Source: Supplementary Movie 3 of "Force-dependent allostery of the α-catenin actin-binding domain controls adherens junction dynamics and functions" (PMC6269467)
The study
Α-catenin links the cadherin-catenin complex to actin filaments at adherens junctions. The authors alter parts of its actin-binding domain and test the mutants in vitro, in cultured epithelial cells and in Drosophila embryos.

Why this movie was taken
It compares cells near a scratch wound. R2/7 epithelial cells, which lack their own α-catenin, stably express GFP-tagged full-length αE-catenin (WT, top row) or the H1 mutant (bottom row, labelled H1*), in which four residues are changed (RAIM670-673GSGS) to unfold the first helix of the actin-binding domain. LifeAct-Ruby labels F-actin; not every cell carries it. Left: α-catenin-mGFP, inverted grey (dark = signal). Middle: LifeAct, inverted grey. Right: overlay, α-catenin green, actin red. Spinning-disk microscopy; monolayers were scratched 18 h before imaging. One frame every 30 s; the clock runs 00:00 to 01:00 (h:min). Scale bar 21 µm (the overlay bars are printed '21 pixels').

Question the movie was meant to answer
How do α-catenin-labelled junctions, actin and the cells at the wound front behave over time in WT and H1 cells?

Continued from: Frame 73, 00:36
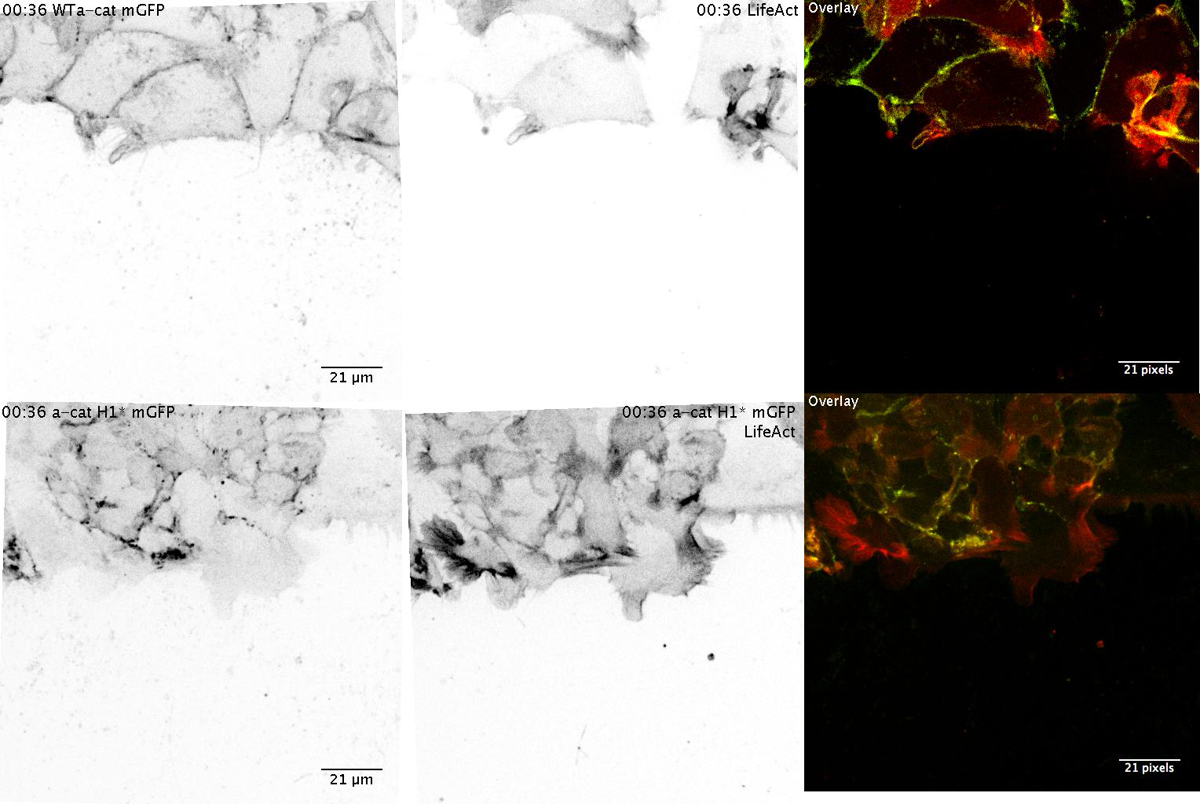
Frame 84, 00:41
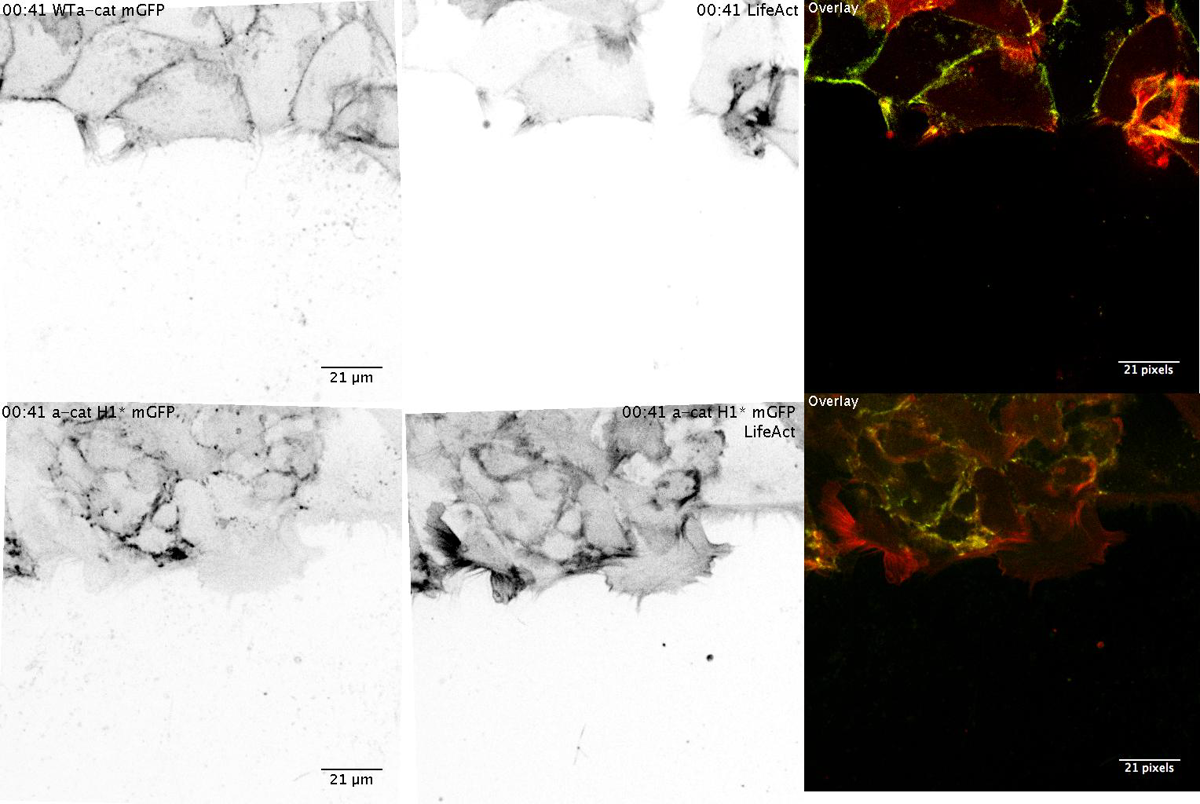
The H1 front cell swaps its narrow tongue for a broader lamellipodium. The tongue shortens to a spiked stub by about 00:38, while the margin beside it fills out into a rounded sheet fringed with short spikes and the corner facing the flanking gap draws out to a point. Protrusion has probably shifted from one focus to branched assembly along the edge, with bundled filaments making the spikes.

In the other front cell, the band at the base of the streaked fan breaks up and the fan narrows. Thin fibres appear on the substrate, then the once actin-poor lobe beside it becomes a dense ruffle from about 00:39. Behind the front, the F-actin cap shrinks to a thin line by 00:41, so it was a transient protrusion. From about 00:39 a cell behind spreads another F-actin-rich lamella across the base of the broad front cell, so cells overlap here rather than simply meeting edge to edge. The H1 arc keeps its dense patch and cable, while the two oblique α-catenin strands behind it draw into a thicker band.

In the wild type, the looped finger retracts and the upright folds merge into a ring-like ruffle, while the contacts stay continuous and the edge barely moves.

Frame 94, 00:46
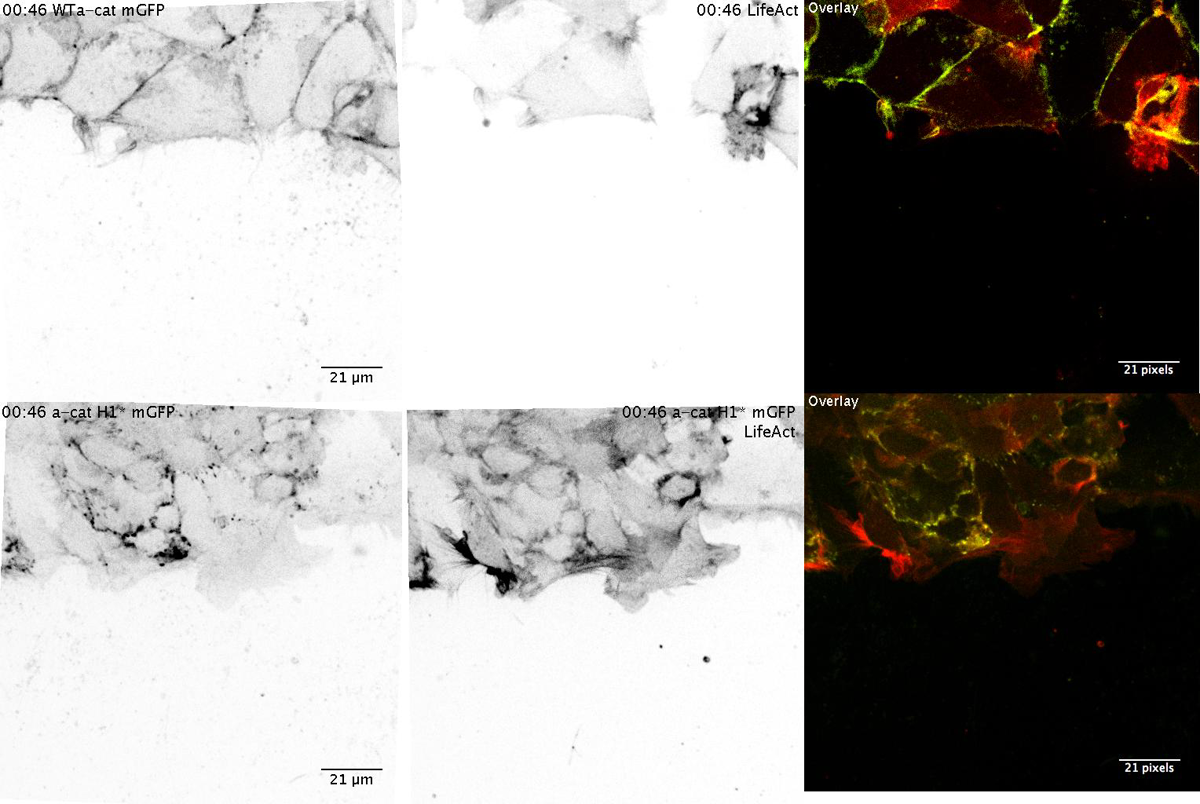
The broad H1 front cell is being overlapped from behind while it concentrates its own protrusion into two lobes. The lamella crossing its base keeps spreading, and from about 00:43 a second sheet advances from the side of the actin cable until the two nearly meet by 00:46. At the wound, the pointed corner rounds out by about 00:44 and pushes farther alongside the flanking gap, while a blunt lobe extends; spikes shorten and the edge between them becomes concave, probably held back by contraction.

In the other front cell, the dense ruffle compacts and the streaked fan collapses into a narrow oblique band, leaving thin fibres on the substrate, as expected if contraction outpaces assembly. Near the gap, a partial F-actin arc closes into a ring by 00:46. It may be a contracting cell border or a circular ruffle. The H1 α-catenin arc keeps its dense patch and cable, and short α-catenin spikes appear along the comb-like border behind the broad cell from about 00:43.

In the wild type, an oblique contact straightens, probably under tension. The contact between the narrow cell and its finger-bearing neighbour becomes fainter and patchier, while the opposite one stays crisp. The ring-like ruffle spreads a mottled lobe toward the wound, but the rest of the edge barely moves.

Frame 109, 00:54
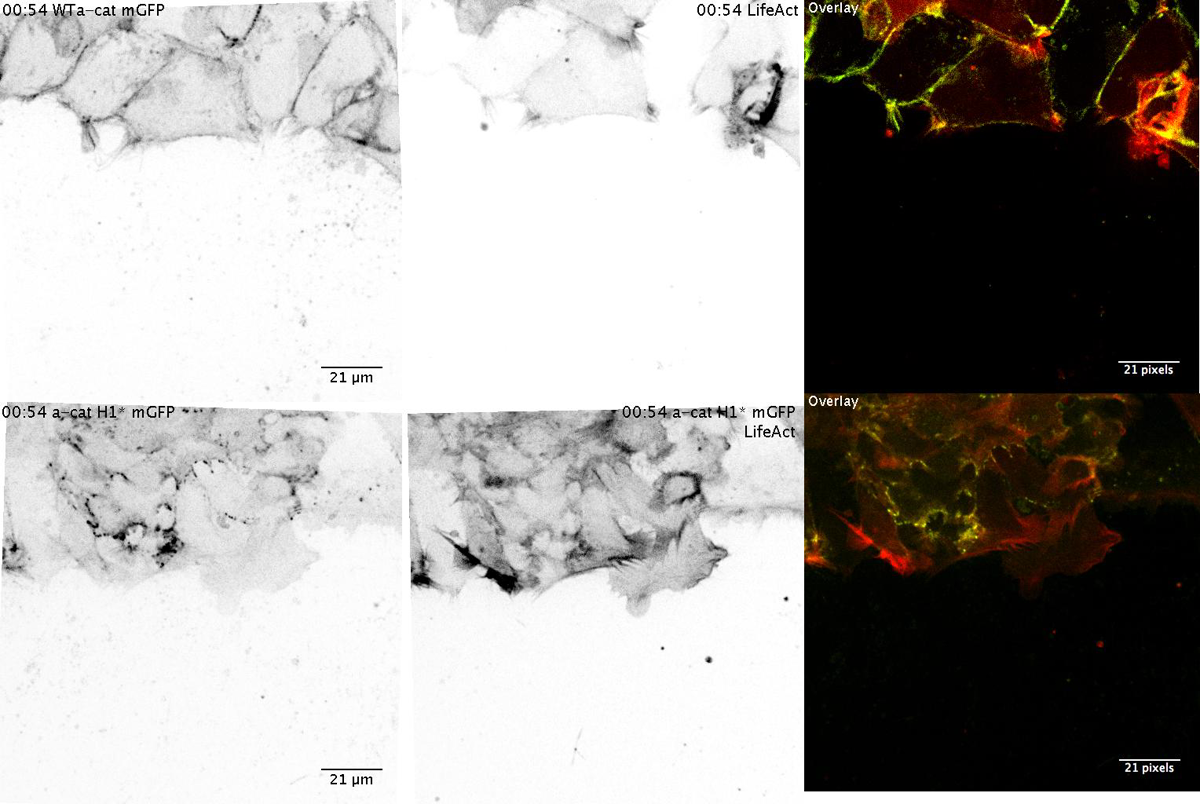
The H1 cells behind the broad front cell reach their greatest overlap with it. F-actin in the sheets crossing its base peaks at about 00:53, then a split opens between them by 00:54, with the cable side ending in spikes. Along the border behind, the comb-like spikes lengthen in both markers from about 00:50. Bundles pulling end-on on cadherin clusters would give this pattern, though filopodia-like contacts could too. The older H1 arc persists as coarse puncta around small pale areas; these keep diffuse α-catenin well above the bare substrate, so they are covered by cells, not holes. The F-actin ring also persists, thinner on one side.

Ahead, the front cell's blunt lobe extends until about 00:49, turns spiky and withdraws to a small rounded tip, while its corner retracts, re-extends and gains a dense rim. The other front cell's dense ruffle briefly opens into a mottled lobe, then compacts into an oblique band, so protrusion still yields little net advance.

In the wild type, the ring-like ruffle condenses into a dense bar along one side and its lobe breaks up and shrinks. The narrow cell's contact with its finger-bearing neighbour stays patchy, and short α-catenin spikes begin to appear at its free edge as that edge starts to draw back.

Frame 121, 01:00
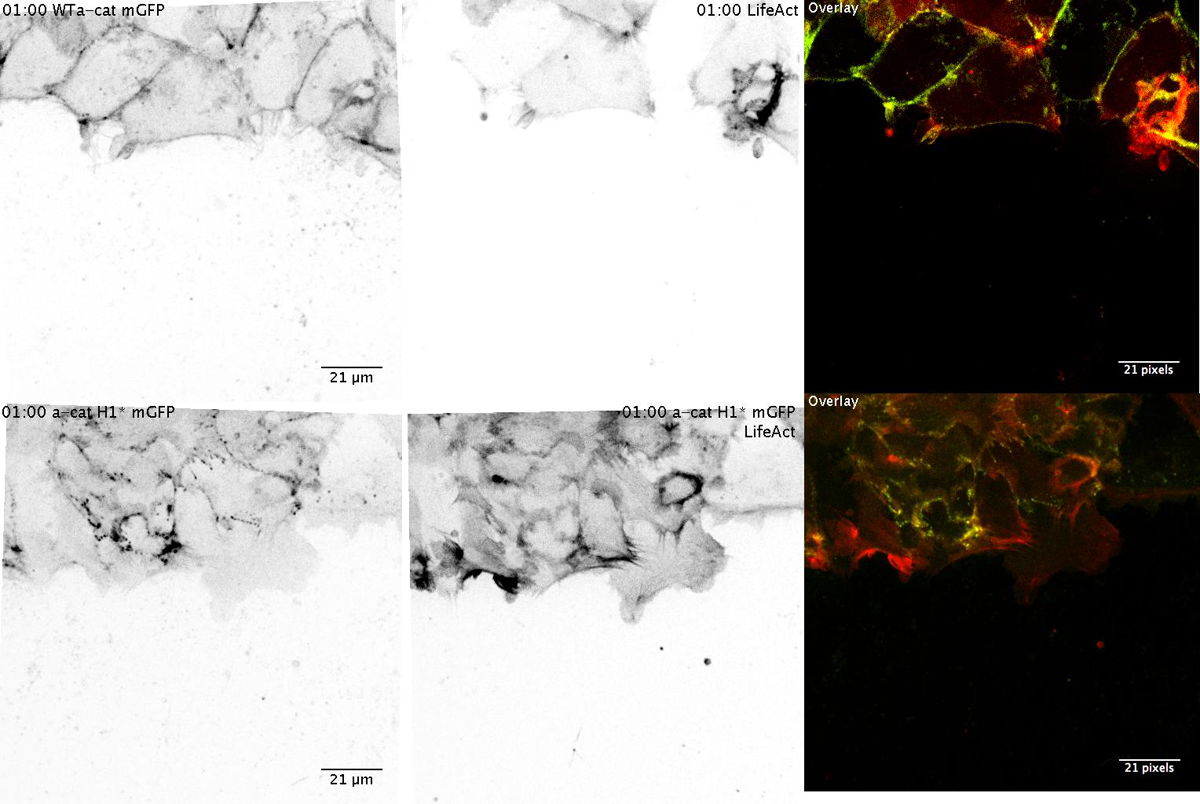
The overlapping H1 cells draw apart while their contacts hold. From about 00:54 the two sheets across the broad front cell's base withdraw in opposite directions, leaving spiky F-actin fringes facing each other across a pale area. Diffuse α-catenin there stays near the level of the lamellipodium, so this is probably the front cell's own actin-poor lamella uncovered again, not a gap. At the wound, that cell pushes a thin sheet past its dense corner rim at about 00:55, draws it to a point by 00:57, then pulls it back, while its blunt tip re-extends modestly. The other front cell's oblique band breaks into separate compact ruffles.

The old H1 arc now curves around a larger pale, cell-covered area, so its clusters rearrange without dispersing. The F-actin ring becomes more evenly closed; its identity remains unclear.

In the wild type, the narrow cell's free edge retracts about 5 µm into a concave arc lined with α-catenin, leaving parallel fibres ahead of it, as expected if contraction pulls the edge off lasting adhesions. Its contact on the finger-bearing side is now diffuse and broken; the opposite one stays crisp. The ruffling cell's dense bar persists. Coarse, persistent H1 clusters fit altered actin anchorage, though one field per genotype cannot separate this from differences in tension, expression or packing.

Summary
Cadherin-catenin contacts hold the sheet together while front cells extend actin-rich protrusions into the wound, and α-catenin couples those contacts to actomyosin. Measured against the substrate, neither front advances over the hour, and one H1 cell retreats.

Wild-type contacts are mostly thin and reach the wound as continuous lines. A narrow front cell pushes out a tongue about 5 µm long at 00:19–00:23, with α-catenin lines extending along its sides, then loses it by 00:28 while the ends of its contacts barely move. Later one of its two contacts becomes patchy (from about 00:45), and its free edge retracts about 5 µm by 01:00, leaving fibres. One cell ruffles persistently.

H1 cells keep exchanging protrusions. Lobes collapse to stalks by 00:09, regrow from 00:10, become a dense paddle by 00:28, and end as compact ruffles by 01:00. Across the gap, a neighbour's lamella withdraws about 13 µm by 00:36. From 00:39 cells behind spread sheets over or under the base of the broad front cell, overlap it most at about 00:53, and draw apart by 01:00. These cycles probably reflect branched actin assembly competing with retrograde flow and contraction. Behind this front, H1 α-catenin persists as coarse puncta near actin cables; its arc compacts by about 00:36 and then curves around cell-covered pale areas.

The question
The movie answers this partly. Wild-type α-catenin marks thin contacts that straighten, extend or lose definition within minutes (00:17, 00:23, 00:46, 01:00). H1 α-catenin forms coarse clusters that move and regroup but outlast the protrusions ahead (00:00, 00:10, 00:28, 00:41, 01:00). H1 front cells show broad, unstable, α-catenin-poor lamellipodia; wild-type protrusion appears more local, although patchy LifeAct prevents a fair comparison.

In other work, removing the first helices of this domain strengthens its solution binding to F-actin 18-fold, and the cadherin complex then no longer needs force to bind stably (PMC9402232). Persistent H1 clusters fit such stronger or less regulated anchorage, but bond strength and molecular turnover are not measured here. One field per genotype, 18 h after scratching, cannot establish a difference in migration.

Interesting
First, an H1 protrusion regrows where a stalk remained (00:09–00:10). Retained adhesions may serve as footholds for new assembly. Confidence is moderate for the regrowth site, since focus also recovers then, and low for the mechanism. Imaging paxillin with LifeAct, with and without Arp2/3 inhibition, would test it.

Second, α-catenin lines extend along the wild-type tongue within about two minutes and vanish as it collapses (00:21–00:25). They could be new contacts with neighbours spreading alongside, or folded tongue membrane. The lines are clear, their nature is not. Labelling neighbouring cells differently, with E-cadherin and uniform LifeAct, could distinguish these.

Third, an H1 F-actin ring closes near the flanking gap by 00:46 and persists to 01:00. It may be a contracting cell border, perhaps of a cell being extruded, or a circular ruffle. Its persistence argues weakly against a brief ruffle, but confidence is low. Z-stacks with membrane, nuclear and myosin markers would identify it, and replicate fields in both genotypes would show whether it depends on H1.

